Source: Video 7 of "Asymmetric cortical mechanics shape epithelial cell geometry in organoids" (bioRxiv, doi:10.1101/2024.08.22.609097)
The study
The authors grow MDCK (dog kidney epithelial) cells in Matrigel as cysts, which are single layers of cells around a fluid-filled cavity, the lumen. The apical side of each cell faces the lumen and the basal side faces outwards. They measure actin and myosin at the cell borders, perturb them, and compare cell shapes with simulations.

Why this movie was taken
It is one of the drug perturbation tests. Live 5-day-old cysts expressing actin-GFP (grey, reports actin) are filmed before and during treatment with 200 nM latrunculin A, an inhibitor of actin polymerisation. Three panels side by side appear to show three different cysts in section, all given the same treatment; no control panel is labelled. Labels read "No drug" then "+Latrunculin A". The clock is mm:ss, from -30:00 to 55:00, about 5 min per frame; time zero is presumably drug addition. Spinning disk confocal, 37°C. Scale bars are labelled 5 µm in the frames (the written legend says 10 µm).

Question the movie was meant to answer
Does inhibiting actin polymerisation affect the actin signal and the shape of cells in a cyst, and if so, how?

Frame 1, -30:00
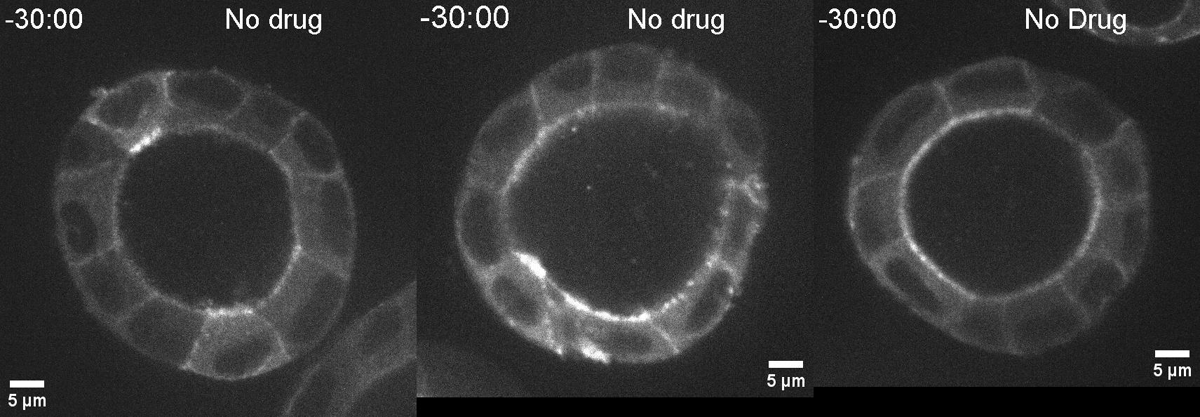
These MDCK cysts are closed epithelial shells, each one cell thick around a fluid-filled lumen, and their cells hold their shape by balancing cortical tension, cell-cell adhesion and, as known from other work, the pressure of the fluid pumped into the lumen. Actin is polarised in all three. Actin-GFP is strongest along most of the apical surface facing the lumen, thinner along the lateral borders between neighbours and generally weak on the basal side. The apical band probably combines the cortex, the microvilli and the junctional actin belt, and its beaded texture in the middle cyst would fit clustered microvilli. The diffuse cytoplasmic signal probably includes unpolymerised actin, and the dark ovals are nuclei.

Cortical filaments turn over constantly, and latrunculin A binds monomers so that lost filaments are not replaced. The experiment therefore asks whether the cells need this renewal to keep their actin distribution and shape.

Before the drug, the cysts look intact, with open, rounded lumens and continuous walls of roughly cuboidal to flattened cells. A few cells carry much brighter patches, especially apically in the middle cyst. Uneven reporter expression or real differences in filament density could explain these, so each cyst is best compared with its own baseline.

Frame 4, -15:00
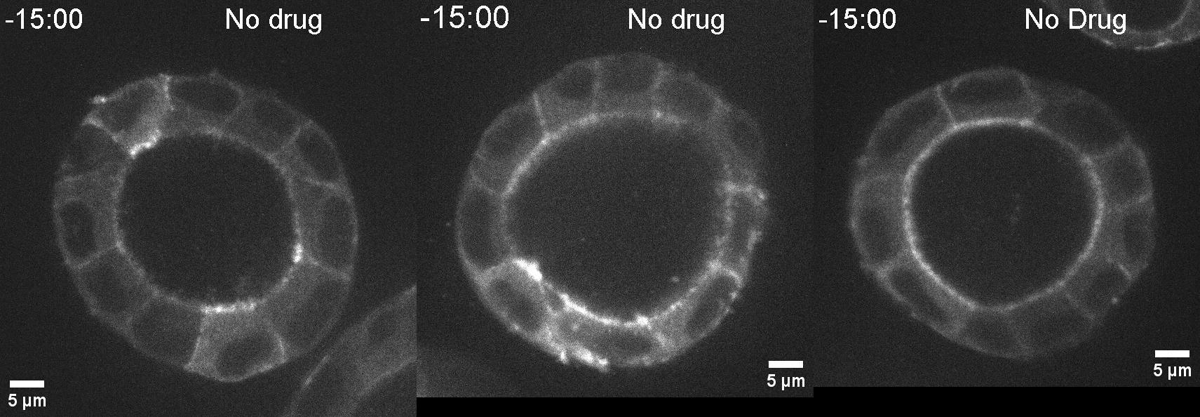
Without drug, the epithelium holds a mechanical steady state while its actin keeps rearranging locally. Over these 15 minutes, all three cysts keep nearly the same lumen size, wall thickness and cell outlines, and the apical-over-basal actin bias persists. This suggests that cortical tension, adhesion and probable lumen pressure stay close to balance.

Within that stable shape, actin patches remodel in minutes. In the left cyst, a compact actin spot appears by -25:00 at the apical end of a lateral border and persists, perhaps a local junctional accumulation or a microvillar cluster. In the middle cyst, the compact basal patch spreads into irregular streaks, possibly small basal protrusions or ruffles, and the beaded apical band shifts its brightest points. This fits ongoing filament turnover, though the movie does not measure it.

The middle cyst's brightest apical actin dims slightly, which could be bleaching or a focus shift, so small later losses of signal should be read cautiously.

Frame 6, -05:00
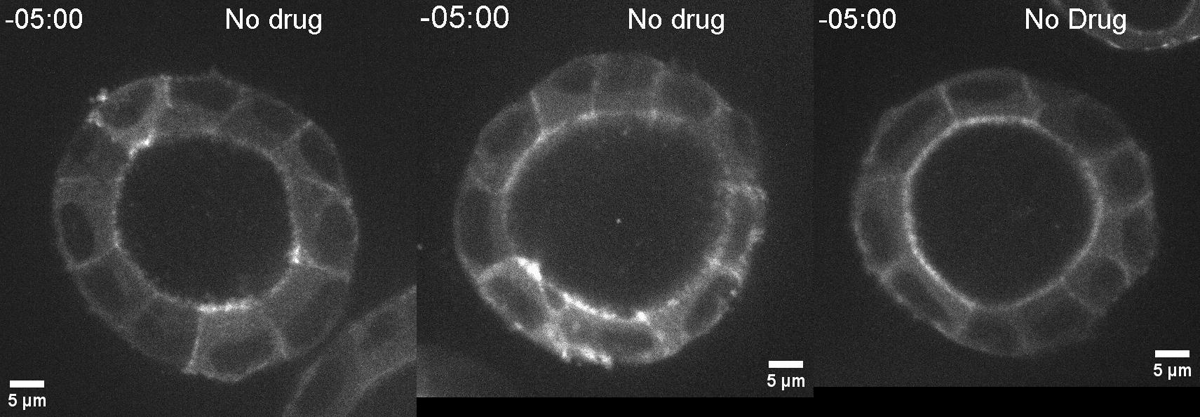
The epithelium is still in its mechanical steady state just before the drug: lumen size, wall thickness and cell outlines barely change in any cyst, and the apical actin bias persists. With about 25 minutes of stable shape behind them, any clear, coordinated change after latrunculin would be hard to put down to ordinary drift.

Actin is still being reorganised within single cells. In the left cyst, one cell's bright apical patch shrinks and dims over the 10 minutes, while a small basal actin projection on the same cell becomes a larger, beaded cluster by -05:00. This is probably local disassembly and assembly at separate sites, though a slight focus shift could contribute, and nothing shows actin moving from one to the other.

The middle cyst's brightest apical clumps and basal streaks largely stay in place. Such structures can persist while their filaments exchange subunits, so their stability does not rule out turnover; blocking polymerisation will test whether they depend on it.

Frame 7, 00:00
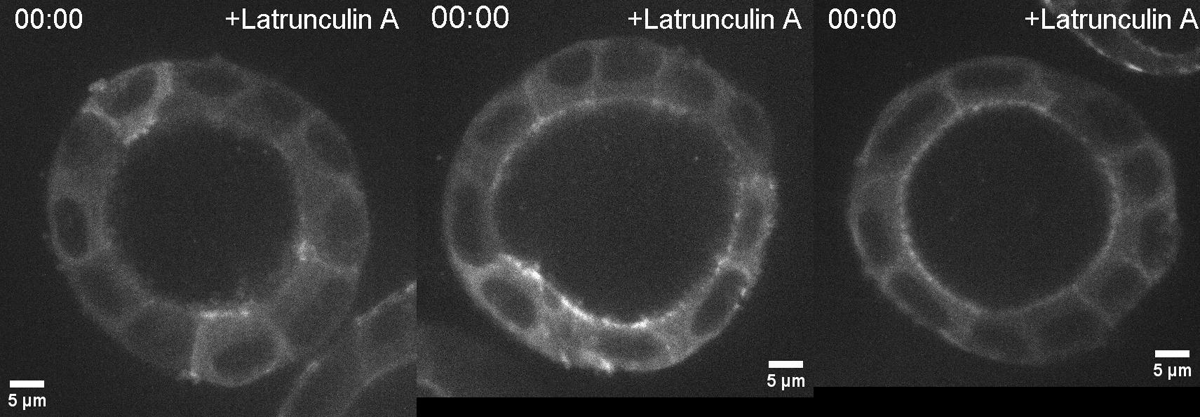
The epithelium leaves its steady state as the label changes to latrunculin A: cortical actin becomes less distinct while the shells widen abruptly. The left cyst is hit hardest. Apart from its two bright cells, its apical lining falls to about the cytoplasmic level, and many lateral borders lose contrast at the same step. In the right cyst the apical band dims and thins but stays continuous, and its lateral borders still stand out. In the middle cyst the large apical clump flattens along the lumen surface, and an apical line survives. Early filament loss without replacement would fit, with the amount of loss differing between cysts.

The widening is large for one interval. Lumen area in section rises by roughly a quarter to a third in all three cysts, against a slight shrinkage before the drug, and the outer outlines of the left and right cysts grow by about a tenth. The wall stays continuous. A weaker cortex could yield to lumen pressure this way. However, adding medium can also shift the focal plane or osmolarity, and a section nearer the equator would look larger too. The exact delay after drug addition is unknown, so only a continuing change would favour the drug.

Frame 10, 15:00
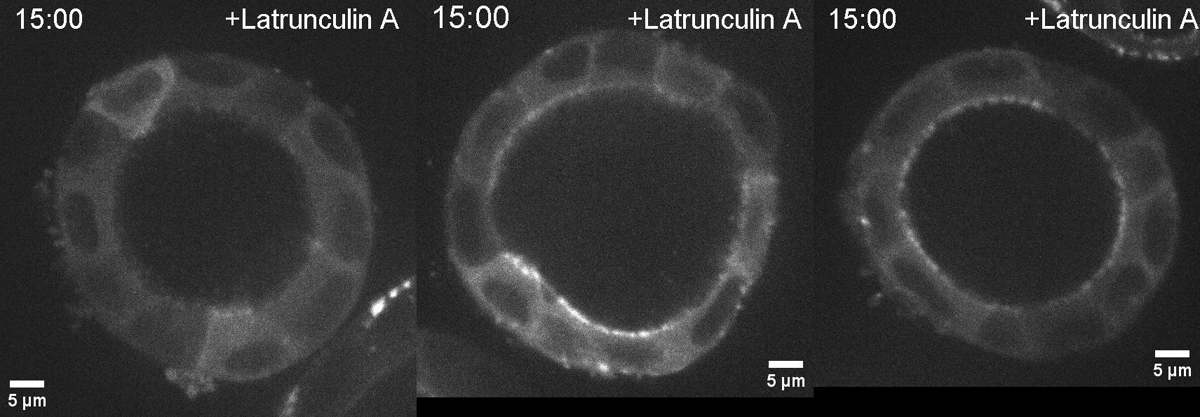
The cysts lose cortical actin unevenly while the epithelium stays sealed, and this continuing change now favours a drug effect over a disturbance from adding medium. The left cyst's remaining apical patches and bright cell edges become diffuse, and the right cyst's lateral borders, still distinct until 10:00, begin to fade. Apical actin takes two forms. In the middle cyst the formerly beaded band is a smooth, thin line by 05:00 to 10:00, whereas the right cyst's fairly smooth band breaks into puncta by 15:00. Known latrunculin effects suggest that fast-turnover filaments are lost first, while stable bundles, perhaps microvillar, survive or collapse into clumps. A neighbouring cyst beside the left one also gathers bright clumps along its outer edge, so clumping is not confined to apical cortex.

Basally, small rounded actin-positive buds appear by 05:00 on the left and right cysts and persist, clustering on certain cells. They may be blebs where the weakened cortex yields, or remnants of collapsed protrusions.

Lumens enlarge again by 05:00, to about 40 to 55% more area than just before the drug, then plateau, with the wall thinning locally. Probably a softer cortex lets lumen pressure stretch the cells to a new balance, though a focus shift could contribute.

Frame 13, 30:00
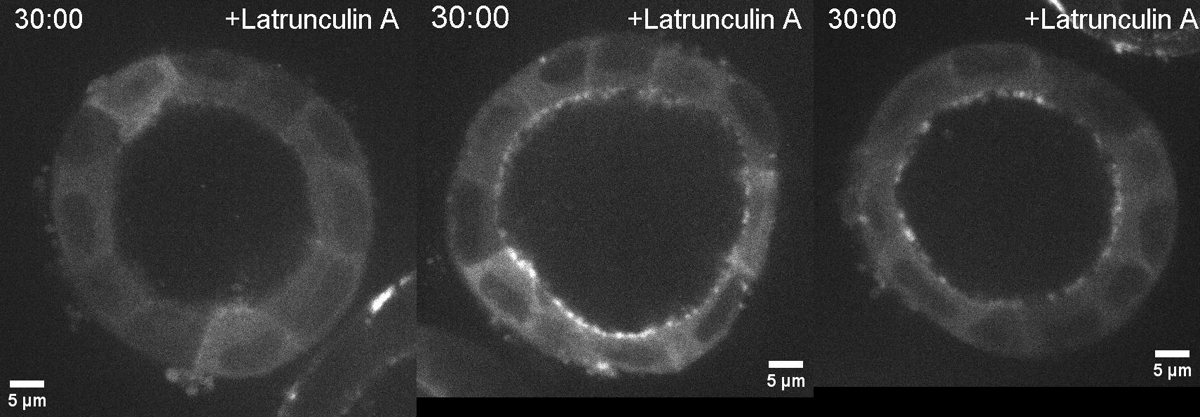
The apical cortex is now coming apart into separate clumps in the cysts where it had lasted longest. In the middle cyst, the near-continuous apical line breaks into beads between 20:00 and 30:00, even on its brightest cells. The right cyst's puncta become fewer, coarser and more widely spaced. Without new polymerisation, the remaining filaments are probably losing their connections and collapsing into foci, perhaps pulled together by residual myosin, which is not imaged here. So the resistant apical actin was slower to respond, not immune.

In the left cyst, which keeps least cortical actin, the dark nuclei fill with actin-GFP signal and their outlines fade, while those of the middle cyst's bright cells stay dark. Freed monomers probably enter the nucleus: latrunculin B is known to raise nuclear actin strongly in other cells (PMC12860355). A section grazing the nuclei could add to the fading.

The left cyst's bright lower cell rounds its apical surface toward the lumen, perhaps because a fragmented cortex no longer holds it taut. Outer outlines and lumens barely change, and the wall stays continuous with basal buds in place. Adhesion evidently still holds the epithelium together.

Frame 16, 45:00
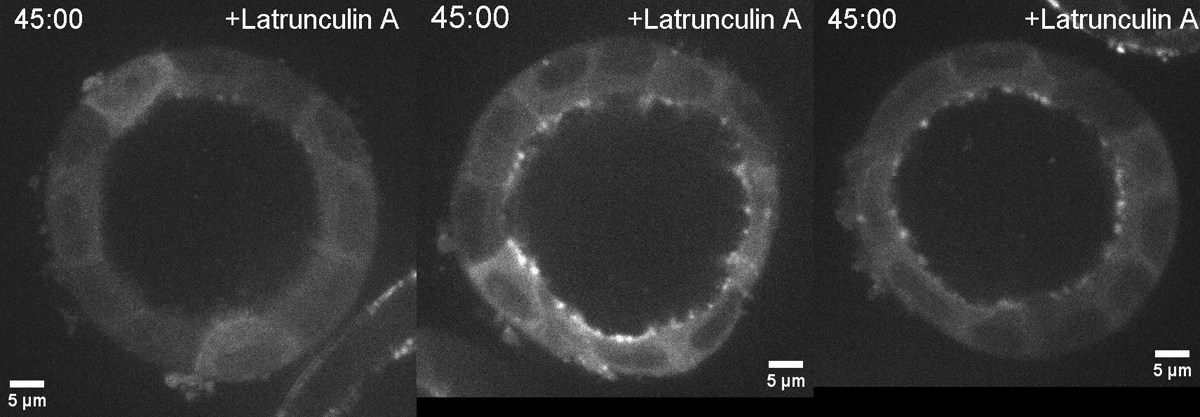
The three cysts now diverge in shape, although actin loss continues in all. In the middle cyst, the apical beads gather into fewer, brighter foci with widening gaps, and the lumen surface becomes scalloped. Several actin-rich crests project into the lumen at cell-cell borders, while actin-poor apical faces between some of them look recessed under only faint haze. Its lumen shrinks by about 7% while the outer outline largely holds, so parts of the wall thicken. Probably surviving junctional actin contracts or holds its place while bare apical membrane yields between, but the faint haze leaves the true membrane position uncertain.

The left cyst instead resumes widening after its plateau: lumen area grows by about a fifth, its wall thins, and its nuclei approach the cytoplasmic level of actin-GFP. Its lower bright cell keeps a broadly rounded apical face. The right lumen widens by only about 7%, with sparser puncta. Lumen pressure or remaining cortical strength may therefore differ between cysts.

On the middle cyst, a basal bud is clear at 35:00, smaller at 40:00 and larger again by 45:00, which suits a dynamic bleb better than a static remnant. All walls remain continuous, so adhesion still holds.

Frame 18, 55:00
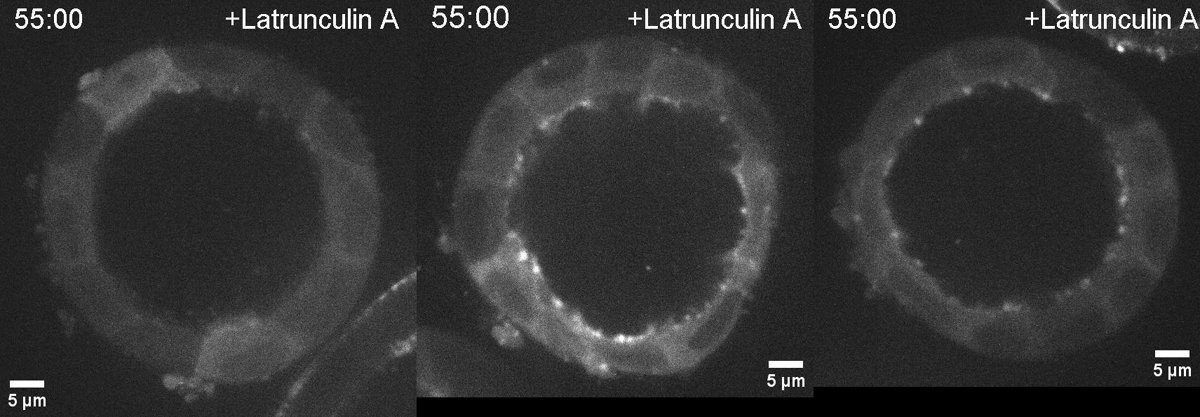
Two of the cysts are still being stretched at the end, while the epithelium stays sealed and its actin is reduced to scattered apical foci. In these 10 minutes the left and right lumens each gain more than a tenth in area, and the left side walls thin further. Compared with just before the drug, lumen area has about doubled in the left cyst and grown by about two thirds in the right. Probably softened walls keep creeping under lumen pressure. A focus shift alone would enlarge a spherical shell's section without shrinking the area of its wall, yet the left wall's area falls slightly.

The middle cyst is nearly static: its foci keep roughly their positions and its scalloped surface persists, so this remnant actin does not rebuild a continuous cortex. The left cyst's nuclei now hardly stand out from the cytoplasm, as expected if most of its actin is unpolymerised and diffusing.

The middle cyst's basal bud below its bright cell swells markedly by 50:00, then persists as a lobed cluster with bright spots. Known blebs grow within about 30 seconds and retract within minutes (PMC4632591), so this one is unusually long-lived, perhaps because too little cortex reforms to pull it back.

Without a vehicle control here, the cause is inferred from timing.

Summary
MDCK cysts are sealed epithelial shells whose shape reflects cortical tension, adhesion and, probably, lumen pressure. From -30:00 to -05:00, all three cysts held their shape while apical and basal actin patches rearranged locally, so stable shape coexisted with a changing cortex. Around 00:00 cortical actin dropped, most in the left cyst, whose apical lining and lateral borders lost contrast together, and the lumens widened abruptly. By 05:00 lumen area was about 40 to 55% above its pre-drug value, and it then plateaued. By 15:00 the right cyst's apical band was punctate and basal buds decorated the left and right cysts. By 30:00 the middle cyst's apical line had broken into beads, and actin-GFP was filling the left cyst's nuclei. From 45:00 to 55:00 the left and right lumens widened again, while the middle lumen shrank slightly and became scalloped, with actin-rich crests at cell borders. Probably, blocked polymerisation left lost filaments unreplaced, residual actin collapsed into foci, and the weakened cortex let cells stretch. No wall visibly ruptured, so adhesion apparently outlasted the continuous cortex.

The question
Largely answered for actin, partly for shape. Compared with -05:00, the 30:00 and 55:00 frames show apical actin reduced to separate foci in the middle and right cysts and nearly lost in much of the left. Fragmentation, and nuclei that brighten relative to cytoplasm, go beyond simple bleaching. The shape change is substantial but varies: by 55:00 lumen area has about doubled in the left cyst, grown by about two thirds in the right and by a third in the middle. Faded borders make individual cell shapes hard to measure, and single sections cannot exclude a focus shift, especially in the jump at 00:00. No vehicle control is shown. In the study's washout movie, whose cyst resembles the right one, the lumen also enlarges in the drug and shrinks over hours after removal as a continuous apical band returns, which supports a drug effect.

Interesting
First, cysts under the same drug lose actin differently: the left apical lining goes at once, while the right and middle bands persist and then fragment. Local drug access, expression level or filament stability could explain this. The difference is clear; the cause is not. Photobleaching recovery at each surface, with a microvillar marker such as ezrin, would test it.

Second, nuclei fill with actin-GFP where cortical actin is most depleted. Latrunculin B is known to raise nuclear actin in other cells (PMC12860355), so freed monomers probably enter. I am fairly confident of the fading contrast, less of its cause, because a section grazing the nuclei would blur them too. A nuclear marker with volumetric imaging would settle it.

Third, the left and right lumens widen late, while the middle one shrinks by about an eighth from its post-drug peak, with actin crests at cell borders. Differences in lumen pressure or surviving junctional contractility could explain this, but three cysts make it tentative. Membrane and myosin markers, lumen puncture and volumetric imaging of more cysts with vehicle controls would separate these, and would also show whether the long-lived basal buds are blebs.

